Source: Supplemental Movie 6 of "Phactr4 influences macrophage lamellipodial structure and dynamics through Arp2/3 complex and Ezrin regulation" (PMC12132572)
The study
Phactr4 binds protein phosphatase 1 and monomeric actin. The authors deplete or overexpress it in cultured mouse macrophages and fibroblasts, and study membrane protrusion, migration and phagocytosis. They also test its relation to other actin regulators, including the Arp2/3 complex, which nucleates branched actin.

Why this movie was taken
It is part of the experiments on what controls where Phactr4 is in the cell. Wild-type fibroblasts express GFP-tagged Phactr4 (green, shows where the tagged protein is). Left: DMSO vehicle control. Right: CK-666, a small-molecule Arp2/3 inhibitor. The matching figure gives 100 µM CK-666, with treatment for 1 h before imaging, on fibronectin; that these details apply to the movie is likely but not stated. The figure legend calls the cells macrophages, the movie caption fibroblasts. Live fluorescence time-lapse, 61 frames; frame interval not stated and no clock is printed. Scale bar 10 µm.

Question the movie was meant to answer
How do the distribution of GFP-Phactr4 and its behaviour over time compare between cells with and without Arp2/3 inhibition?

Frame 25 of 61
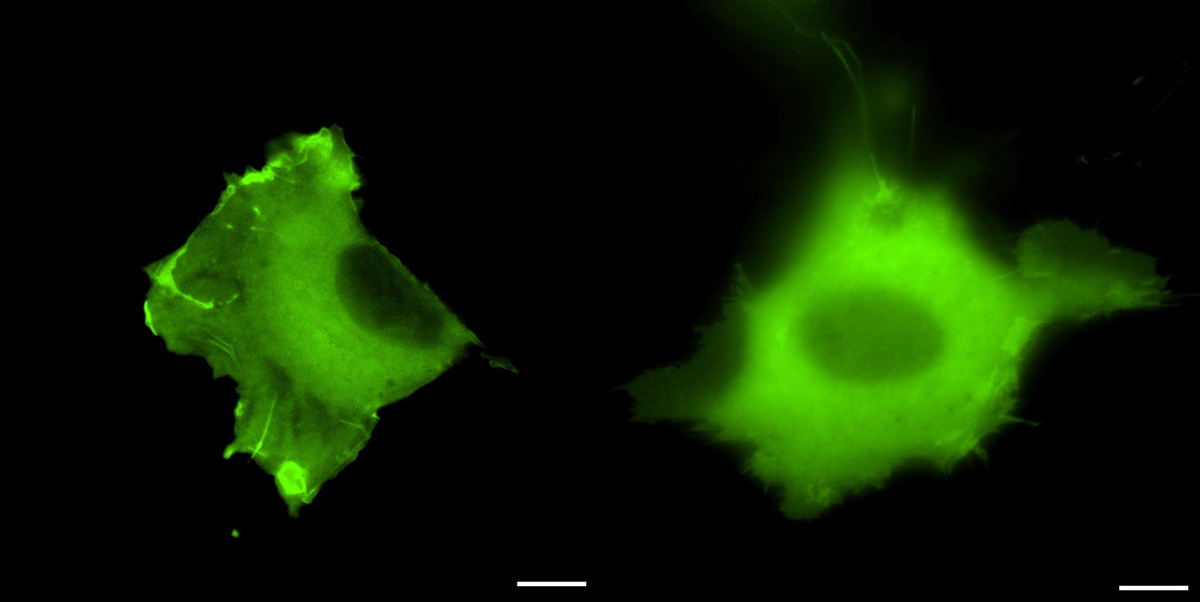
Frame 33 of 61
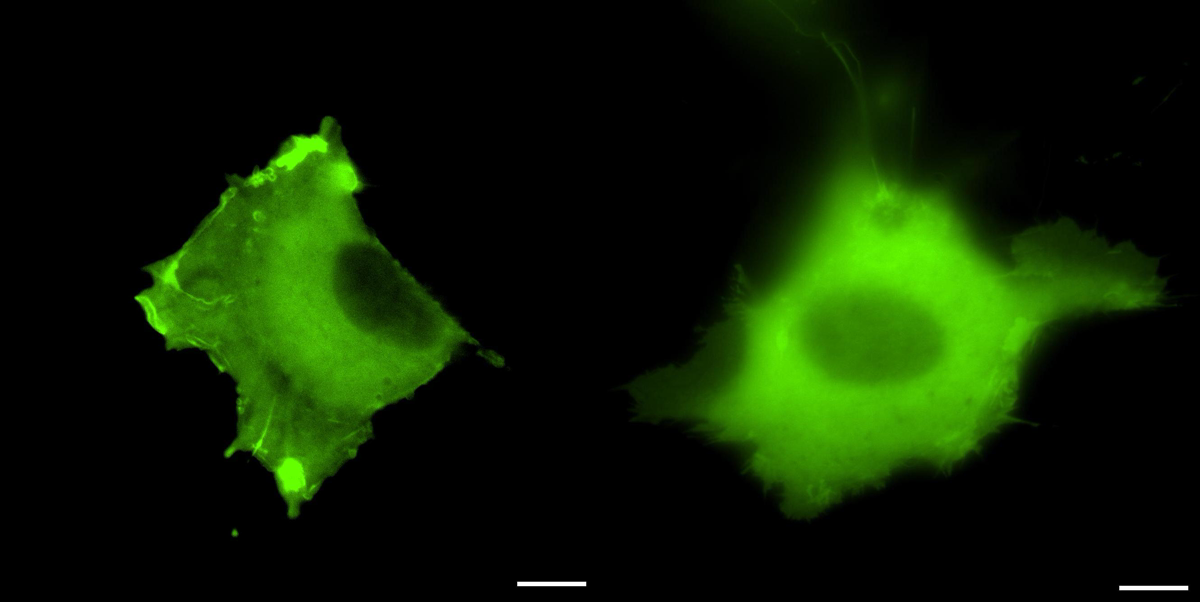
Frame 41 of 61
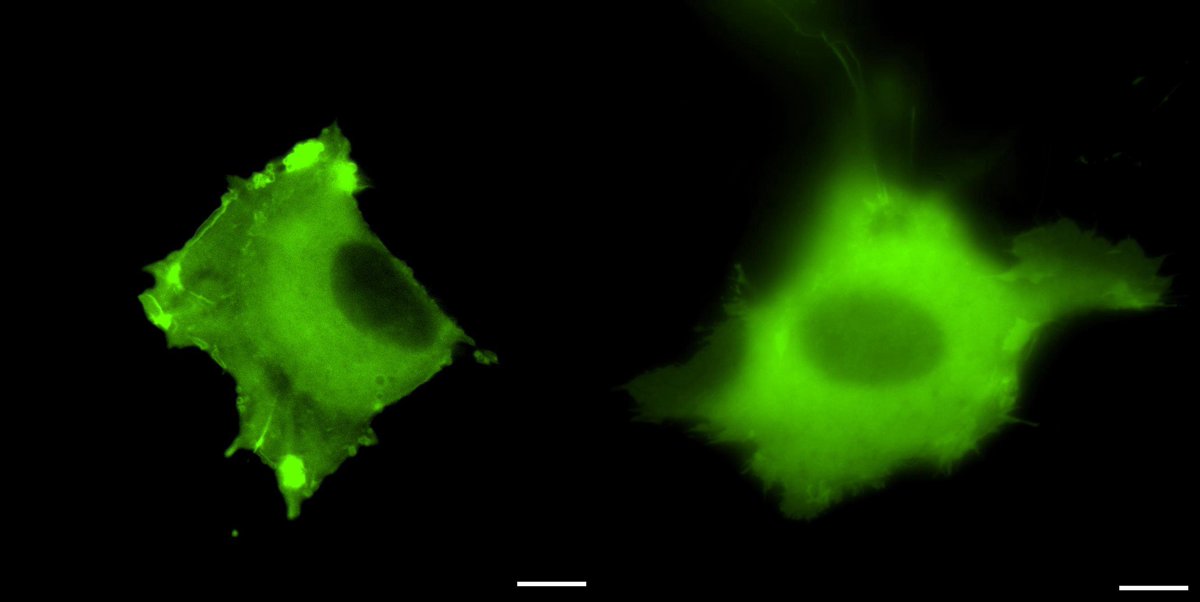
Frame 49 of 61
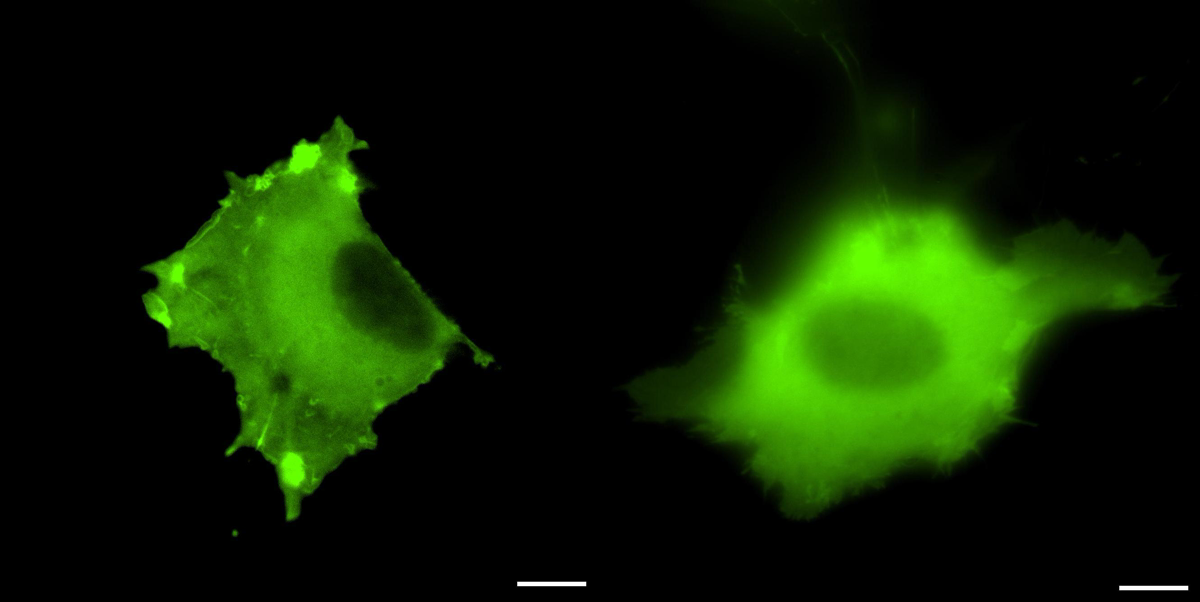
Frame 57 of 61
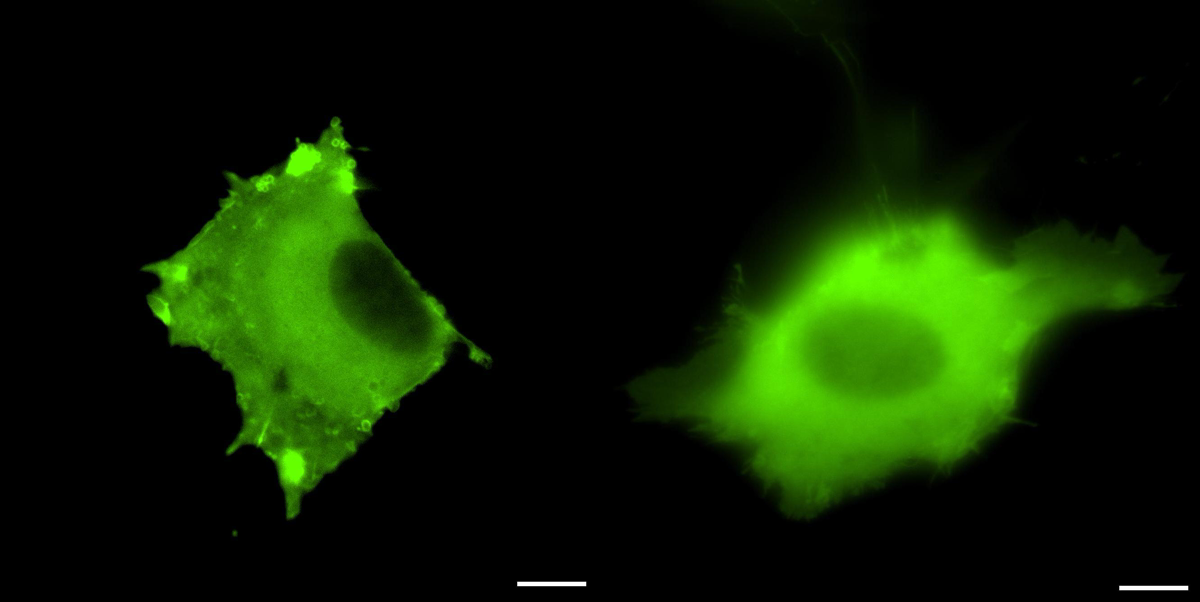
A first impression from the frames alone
A compact Phactr4-poor focus forms and sharpens where streaks converge. Seen: a diffuse dim zone at the lamella base condenses into a small dark, somewhat star-shaped focus, clear by about frames 38-47 and still present at frame 61. It lies in line with the long straight streak, and other faint streaks seem to point toward it, while the surrounding lamella brightens. The notes mention it only as a dim gap. Inference: it could be an actin-dense contractile node that excludes cytoplasm, a vacuole or organelle cluster, a dimple or hole through the sheet, or a strongly attached thin spot. Exclusion from a dense actin node would be notable for an actin-regulating protein.

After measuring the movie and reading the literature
Dark gap narrows, then closes, in a fibroblast
In one control fibroblast a dim patch at the base of the thin lamella shrinks to a dark spot about 2.7 µm wide while the area around it fills with GFP-Phactr4, and then begins to fill in itself; a local lack of cytoplasm explains this best, but the movie cannot show what the spot is.

The test that would decide this, a free volume or actin marker beside GFP-Phactr4, cannot be run on this movie. What follows is one event in one cell.

The lamella of the DMSO-treated fibroblast meets the thick perinuclear cytoplasm at a boundary that is dim in GFP-Phactr4 from the first frame. The first reader saw that zone shrink to a compact dark focus, and the pixels agree. By frames 45-57 it is a sharply bounded spot about 2.7 µm wide, scoring nearly twice the next dark blob of the cell at frame 49. Its level relative to its surroundings falls from 0.69 to 0.40. The nucleus keeps a steady ratio to the perinuclear cytoplasm and there is no frame jump in this panel, so display scaling is an unlikely cause, although a debris dot does fade.

Two parts of the description need changing. The focus does not simply persist: between frames 49 and 61 its area roughly halves, its original centre doubles in brightness, and bright signal enters from the south-east. And convergence is shown for one streak only, which lines up with the spot at mid-movie but whose visible inner end on the whole recedes.

What is it? The lamella brightens as the cell shrinks by about 7% from frame 11, which I infer to be thicker cytoplasm filling in around a place that stays empty. That is not the whole story. Four of four other dim lamella places brighten while this one darkens by about a third, so something local happens too: thinning, an opening, or a growing vacuole. I put this class, lack of cytoplasm, at about 65%. Movie 4's GFP-Phactr4 cell has a larger dark area at the same kind of boundary, but it is there from the start and hardly changes, so it supports the place and not the process.

A dense actomyosin node that keeps Phactr4 out stays at about 15%. In its favour, apparent motion around the spot is inward in seven of seven intervals, though weak, and the narrowing edge alone could produce it. Against it are the Phactr4-bright streak, the shifting outline and the late filling.

The paper uses this movie for edge signal under CK-666; Figure 5C shows the cell before a compact focus exists. Sealing tunnels in endothelium and actin stars in HeLa cells are the nearest published forms I opened; neither is established here. Low interest.

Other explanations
(a) Actin/myosin-dense contractile node that excludes Phactr4: about 15%, raised after the flow test. For: inward apparent motion in 7 of 7 intervals, in line with one streak, star-like outline at frames 43-47, fixed place, independent darkening. Against: only one streak points to it and that streak is Phactr4-bright; its inner end recedes overall; the outline goes lobed, square, triangular, then closes; inward motion is weak and may be only the spot's own edge. No actin marker.
(b) Phactr4-specific exclusion by other material: about 12%. For: Phactr4 is the only label. Against: no evidence for it beyond the dip.
(c) Display, focus or bleaching artefact: about 3%. For: debris dot fades 79%. Against: stable nucleus/perinuclear ratio and opposite trends within one lamella.
(d) Something else: about 5%.
Within the favoured class: opening that reseals - for, core at 0.40 of ring, one-sided bright entry on closing; against, never near background, no all-round rim. Vacuole - for, core darkens on its own; against, irregular changing outline without the bright rim of other rings in this cell. Thin spot/dimple - for, origin as the dim boundary; against, independent darkening.

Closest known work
Nearest opened: PMC8185649 (passages): transcellular tunnels in endothelial cells are recognised and sealed with WAVE and Arp2/3. Same: a signal-poor place that closes. Differs: proven holes, endothelium, WAVE-marked edge; here no hole is proven and there is no all-round rim. Left as new: only one unexplained example with a GFP-Phactr4 label in a fibroblast.
PMC5316839 (passages opened): actin stars (about 5 µm) and asters in adhering HeLa, Arp2/3-driven. Same: star shape and micrometre scale. Differs: defined by F-actin, not imaged here; our centre is dark for an Arp2/3-linked protein.
PMC5490010 (abstract only): ezrin/actomyosin cable around toxin-induced tunnels; no cable visible here.
PMC6169148 (abstract only): phase-lucent macropinosome vacuoles, an ordinary source of dark spots.
PMC12132572 (source, opened): does not mention it in what I read.
Other searches returned nothing closer; they match open titles and abstracts only.

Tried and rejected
Automatic ridge/convergence search: failed its positive control, replaced by a line fit. First Movie 4 measurement sat on the search-window edge; redone in a check. First 'nucleus' readings were off the nucleus; redone in a check. Frame-48 jump as cause: right panel only. GFP-only cell as volume control: no comparable lamella. My earlier statement that no material moves in was untested and is withdrawn: weak inward motion is measured in 7 of 7 intervals. My earlier 'no bright rim' is narrowed to no all-round rim.

